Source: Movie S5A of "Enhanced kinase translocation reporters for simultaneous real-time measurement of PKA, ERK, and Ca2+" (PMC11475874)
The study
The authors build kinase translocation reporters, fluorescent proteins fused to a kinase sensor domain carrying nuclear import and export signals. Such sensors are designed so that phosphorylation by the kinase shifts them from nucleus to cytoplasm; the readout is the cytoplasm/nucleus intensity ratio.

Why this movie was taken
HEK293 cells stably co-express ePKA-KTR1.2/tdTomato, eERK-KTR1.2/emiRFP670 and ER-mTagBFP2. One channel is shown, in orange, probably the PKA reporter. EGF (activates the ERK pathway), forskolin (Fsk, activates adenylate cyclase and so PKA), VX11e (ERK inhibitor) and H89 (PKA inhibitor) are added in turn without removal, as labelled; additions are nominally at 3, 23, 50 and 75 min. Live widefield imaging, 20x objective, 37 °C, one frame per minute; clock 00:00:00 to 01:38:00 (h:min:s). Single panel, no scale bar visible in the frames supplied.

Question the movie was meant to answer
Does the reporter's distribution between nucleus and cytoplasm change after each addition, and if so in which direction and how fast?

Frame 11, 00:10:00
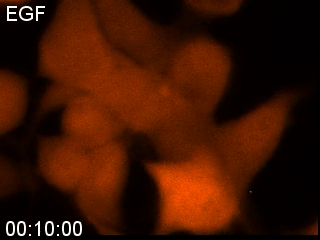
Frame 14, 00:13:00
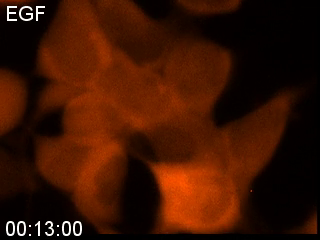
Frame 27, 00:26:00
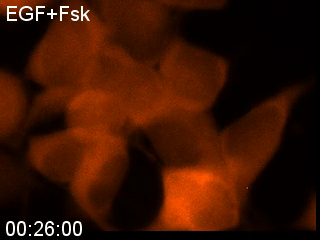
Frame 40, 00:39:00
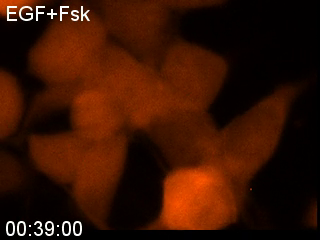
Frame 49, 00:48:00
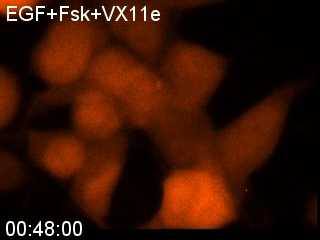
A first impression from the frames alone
ERK reporter returns to nuclei under EGF plus forskolin, before the ERK inhibitor. Frames: nuclear exclusion is nearly level in frames 18-23. After forskolin the lower-left nuclei refill and match their cytoplasm by about frame 43, before the VX11e label in frame 45. Knowledge: PKA can restrain Raf-1, and EGF signalling also fades through receptor internalisation, feedback and phosphatases. Inference: re-entry is real because outer cell borders stay clear while nuclear contrast is lost, but the near-plateau beforehand does not separate a PKA brake from natural decline. The brake would be a pathway interaction that the two-reporter cell line could quantify cell by cell.

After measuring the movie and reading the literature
Raising cAMP sends the ERK reporter back to nuclei
In all six cells measured, the ERK sensor that EGF had driven out of the nucleus came back within about 20 minutes of adding forskolin (which raises cAMP and activates PKA) and before any ERK blocker was labelled; the source paper already reports and plots this with an EGF-only control, and that PKA itself is the cause was not tested.

EGF activates ERK, which phosphorylates this reporter and drives it out of the nucleus. The first reader saw it creep back after forskolin, before the ERK inhibitor VX11e. That is real: in 6 of 6 measured cells nuclear signal, corrected for field brightness, rises 1.35- to 2.32-fold between frames 18-24 and 43. The mean cytoplasm/nucleus ratio falls from 1.64 (frame 23) to 0.69 (frame 44). The ratio fall survives shifting both discs in 5 of 6 cells; in lower-left cell 1 it does not, although its nucleus clearly brightens. Five of six cells were level beforehand; lower-left 1 was still rising.

Two tests could not be run. No EGF-only or vehicle movie was opened, and the paper never blocks PKA before forskolin in EGF-treated cells. The return is seen; PKA as its cause is inferred.

The timing is less tidy than a switch. Nuclear refilling starts at the label in 3 of 6 cells, and at frames 28, 31 and 34 in the others. The addition itself causes a one-frame jump at frame 25, so the first frames should not be over-read.

The channel is the ERK reporter: media-6 shows the same field with the PKA reporter leaving nuclei at forskolin. Two of the six cells hardly express the PKA reporter yet refill, which argues against bleed-through. Movie S3, without VX11e, repeats the return in 2 of 2 cells.

The reader could not separate forskolin from natural decline. The paper can: in Fig 3F, between 23 and 43 min, EGF alone falls from about 1.28 to 1.05 and EGF plus forskolin from about 1.35 to 0.8, by eye. Fading is a real share; forskolin adds to it. The text says forskolin triggered the return of the reporter to the nucleus, Fig 4D plots this experiment, and the JBC version calls the drop ERK inhibition.

Evidence against a strong or general effect: Figs 4I and 4J show weak inhibition, and in PMA-treated neurons forskolin lowers the ERK ratio little or not at all. The claim is kept to EGF-treated HEK293 cells.

The nearest independent paper, from 2017, used almost the same drug order in HeLa cells with FRET sensors and found that forskolin reversed EGF-driven ERK activity before the MEK inhibitor. A 1999 study saw cAMP block ERK without changing Raf-1 activity, so the route may vary.

What remains is why neighbouring cells differ in onset. With one usable PKA curve among six cells, this movie cannot answer it. The finding is correct, already in the source paper, and of low novelty.

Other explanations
1) Natural decline of EGF signalling (receptor internalisation, feedback, phosphatases): contributes; as sole cause about 0.1. For: Fig 3F EGF-only falls 0.7-fold from 25 to 59 min; 3 of 6 cells start after the label, lower-left 1 late. Against: EGF+Fsk curve lies clearly below EGF alone; 5 of 6 cells were level beforehand.
2) Addition, focus, bleaching or drift artefact: about 0.02 for the whole effect. It may account for part of the first one or two frames: jump at f25, 3 of 6 onsets at f25. Against: the refilling builds over about 20 frames in 6 of 6 nuclei with stable registration.
3) cAMP acting through Epac, or PKA through a phosphatase rather than Raf: about 0.2 for a major share; untested. The authors name PP2A.
4) PKA-reporter bleed-through or effect of expressing it: about 0.03. Against: the two lower-left cells read 17-18 in the PKA channel against 197-208 in bright cells, yet refill, and the PKA reporter moves the opposite way. For: those same two cells start latest by nuclear intensity (2 of 6), too few to interpret.
5) VX11e present before its label: about 0.02. Against: S3 has none and shows the same in 2 of 2 cells.

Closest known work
Nearest: PMC11475874 (opened, the source), same experiment, plotted. PMC11871455 (passages opened, its JBC version): same result stated for the matching experiments.
Nearest independent: PMC5247693 (passages opened, Sci Rep 2017): HeLa cells with dual FRET-FLIM sensors, EGF then Fsk/IBMX then U0126 then H89, almost the same order; forskolin reversed EGF-driven ERK activity while reinforcing PKA, before U0126. Differs in cell line, sensor type and IBMX.
PMC2374321 (passages opened, 1999): a cAMP analogue blocks EGF-driven ERK activation in KB cells, but Raf-1 activity was unchanged after 48 h, which speaks against Raf as the universal route; it cites 1993-94 work on cAMP/PKA blocking Raf-1.
Left as new: nothing at population level; only the unexplained spread of onset times between cells.

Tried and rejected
Per-cell link between PKA export and ERK re-entry: attempted in 2 cells, usable in 1 (bilobed); the upper-left PKA ratio (1.65 then 0.65) contradicts the images, so the disc failed after frame 30. S2 cytoplasmic disc left the cell; only nuclear intensity used. In my first version onset was said to be at the label in most cells; the count is 3 of 6, so that is withdrawn. Lower-left 1 C/N fall is not robust to disc placement (0.55-1.10), though its nuclear rise is clear. Focus, drift and bleaching rejected as the main cause. Other searches gave nothing closer.

